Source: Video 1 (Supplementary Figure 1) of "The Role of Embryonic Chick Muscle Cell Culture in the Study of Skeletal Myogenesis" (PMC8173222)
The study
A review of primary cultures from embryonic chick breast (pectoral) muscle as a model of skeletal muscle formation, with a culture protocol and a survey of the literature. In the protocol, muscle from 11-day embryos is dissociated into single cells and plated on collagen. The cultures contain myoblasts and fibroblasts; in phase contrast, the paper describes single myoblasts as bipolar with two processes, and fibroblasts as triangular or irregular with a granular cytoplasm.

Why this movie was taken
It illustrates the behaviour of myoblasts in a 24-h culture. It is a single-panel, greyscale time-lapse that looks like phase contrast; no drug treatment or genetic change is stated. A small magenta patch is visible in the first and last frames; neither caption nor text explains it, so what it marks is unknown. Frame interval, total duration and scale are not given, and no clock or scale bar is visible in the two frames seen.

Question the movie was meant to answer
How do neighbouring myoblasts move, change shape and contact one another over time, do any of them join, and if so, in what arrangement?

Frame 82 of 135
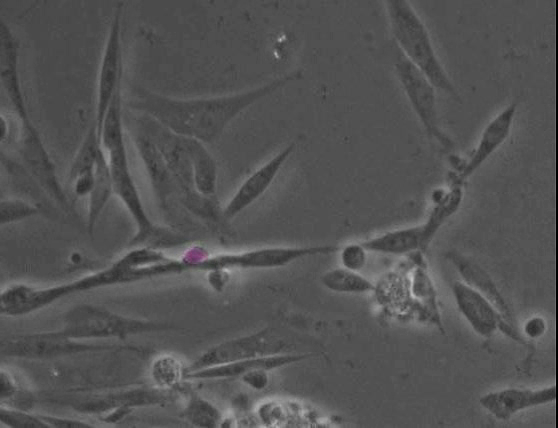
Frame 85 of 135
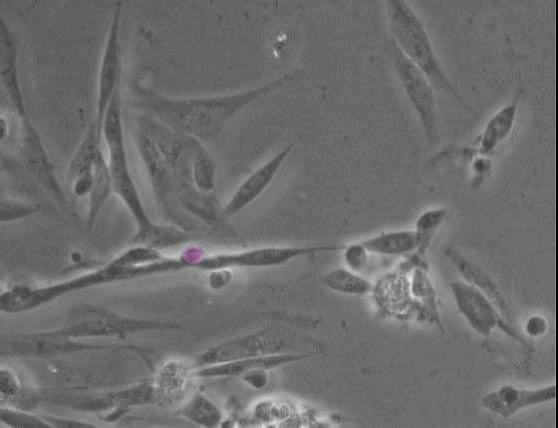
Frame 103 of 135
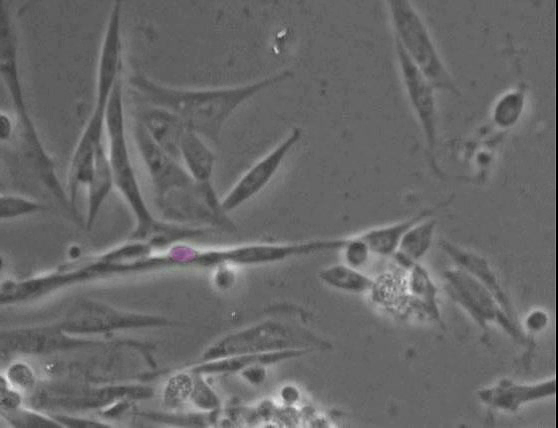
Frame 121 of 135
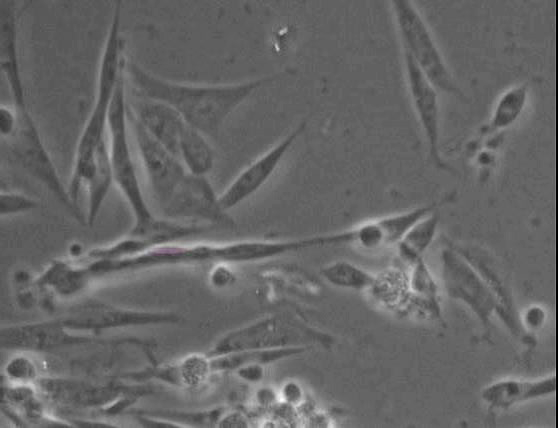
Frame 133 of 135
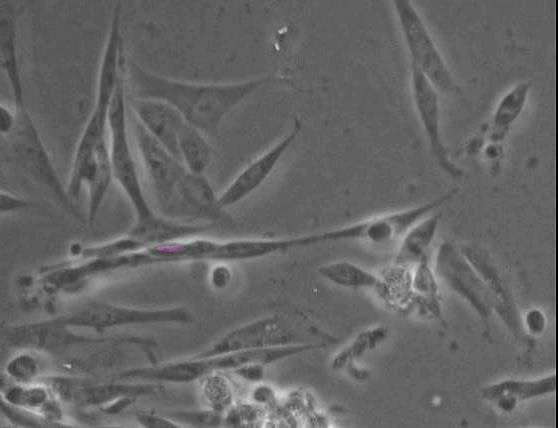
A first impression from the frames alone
A small round cell flattens onto the side of an elongated cell and ends inside its contour. Seen: after most of the movie as a distinct body on the strand, the tinted cell drops in profile (103 to 106), thins to a sliver and ends as a lens inside the strand's outline. The bright halo that separated them is lost. Established: myoblasts fuse with other myoblasts and with myotubes after close apposition and local actin remodelling. Inference: this is the best candidate for joining, and it is side-to-flank, not tip-to-tip, by a cell that never became a full bipolar spindle. The paper describes single myoblasts as bipolar, so a nearly round partner entering the flank would be notable. Overlap or tight adhesion could look the same.

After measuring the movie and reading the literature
Small cell settles along a muscle-cell chain's flank
In one movie, one small cell crawls along the side of a chain of elongated muscle-culture cells and flattens against it, but whether they fused cannot be told, because the only other round cell followed touched the same chain, lost the bright gap in the same way, and let go again.

The deciding test, mixing of membrane or cytoplasm, cannot be run on this unlabelled phase-contrast movie. What follows concerns one tinted cell in one movie.

The cell starts above a long chain of elongated cells in a 24-h chick muscle culture, descends onto its upper flank, moves along it and finally lies flat against it. The untinted green channel shows the flattening, so it is a real shape change. The tint's short axis falls from 16.3 px at frame 103 to 6.5 at 118. The bulge of the chain's upper edge falls unevenly from 8.6 px to about 2 px.

Several details differ from the first reading. The bright gap closed by about frame 76, well before 103. The cell had been elongated, 42 x 14.5 px at frame 49, before rounding up, and it was low at 91-97 before rising again and flattening. There are only 45 distinct images, so the 103-106 drop is a single step.

Does flattening mean joining? A second round cell, under the same chain, twice lost its strand-side halo: from 1.73 of background at frame 40 to 1.14 at 49, back to 1.79 at 58; then to 0.94 at 76, back to 1.75 at 85. Its halo on the other side stayed at 1.24-1.35 over frames 40-97. So of two round cells followed, both lost the gap and one let go. The second episode begins and ends at image jumps (61/64, 82/85), so the first carries the argument. The comparison has limits: that cell never flattened, so it shows only that halo loss is not proof of fusion.

Evidence on the tinted cell is mixed. For fusion: it never detaches and its bulge nearly vanishes. Against: at 127-133 a lens with its own dark outline is visible, and at 109-127 only 20-31% of the tinted pixels are dark, recovering to 54-64%, so part of the 'sliver' may be tint on halo. I favour adhesion or overlap (about 60%) over fusion (about 30%).

The source legend says fusion in this movie tended to be end-to-end. The cell it tints settles side-on, which the legend does not mention, but 'tended' allows exceptions. The paper also treats round myoblasts as a normal stage and shows small myoblasts on myotubes as secondary fusion. Labelled imaging elsewhere has shown mononucleated cells joining myotubes (PMC8693863; PMC5813369).

The result is an ordinary contact with an unproven outcome. Its use is as a caution about reading fusion from phase contrast.

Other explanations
1. Fusion into the flank (about 30%). For: contact kept from about frame 76 to the end, merged upper contour, and possibly why the authors tinted this cell. Against: lens outline at 127-133; halo loss reversed in 1 of 1 control cell. Needed test: dye or membrane mixing; cannot be run.
2. Tint drawing exaggerates the disappearance (contributor; about 10% as main cause). For: dark share of the tint falls to 20-31% at 109-127 and recovers. Against: the bulge itself shrinks in the green channel. Needed test: untinted frames; not available.
3. Focus or splice. Jumps at 37/40 (sharpness 0.0148 to 0.0207), 61/64 and 82/85. From 103 to 133 steps stay at 3.6-4.2 grey levels and sharpness at 0.0177-0.0197, so this does not explain the flattening.
4. A non-myogenic cell riding the chain: possible, unmarked here.

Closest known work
Nearest: PMC8693863 (opened, passages): time-lapse of membrane- and cytoplasm-labelled mouse myoblasts; mononucleated cells join small myotubes at an asymmetric synapse, with mixing; pathway conserved in chicken. Same: mononucleate cell joining a larger one. Differs: fusion proven, drug-accelerated, mouse.
PMC5813369 (opened, passages): live imaging of C2C12 myoblasts moving to and fusing with myotubes, backed by dye and Cre tracing. Same: motile mononucleate partner. Differs: mature myotubes, cell line.
PMC4126691 (opened, passages): chick cultures with round and bipolar MyoD-positive myoblasts. Same: round myoblasts are ordinary. Differs: no live fusion.
PMC8173222 (opened): same movie; reports mainly end-to-end fusion.
PMC11634477, PMC13594122 (opened, passages): the passages found do not address flank versus tip geometry.
Fear 1977: only as cited in the source; not read.
Left as new: only this one cell's unlabelled path and flank contact in a 24-h chick culture, which is not evidence of a new kind of fusion.

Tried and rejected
First contour-bump measure: edge finder jumped to other cells; only its control-cell gap values were kept. Shortest-path contour: frames 70-82 failed and were dropped. Threshold thickness: support only, because the tint brightens the interior. Isolated-cell halo: the tracker drifted off the cell, so its numbers are discarded; by eye the isolated cell at the right edge keeps a halo from 58 to 97. Halo loss as a test of fusion: rejected, because it reverses in the neighbour. No absolute time or size, as neither is stated. Searches surfaced no open study counting tip versus flank fusion in chick cultures; that is an absence in these searches only.

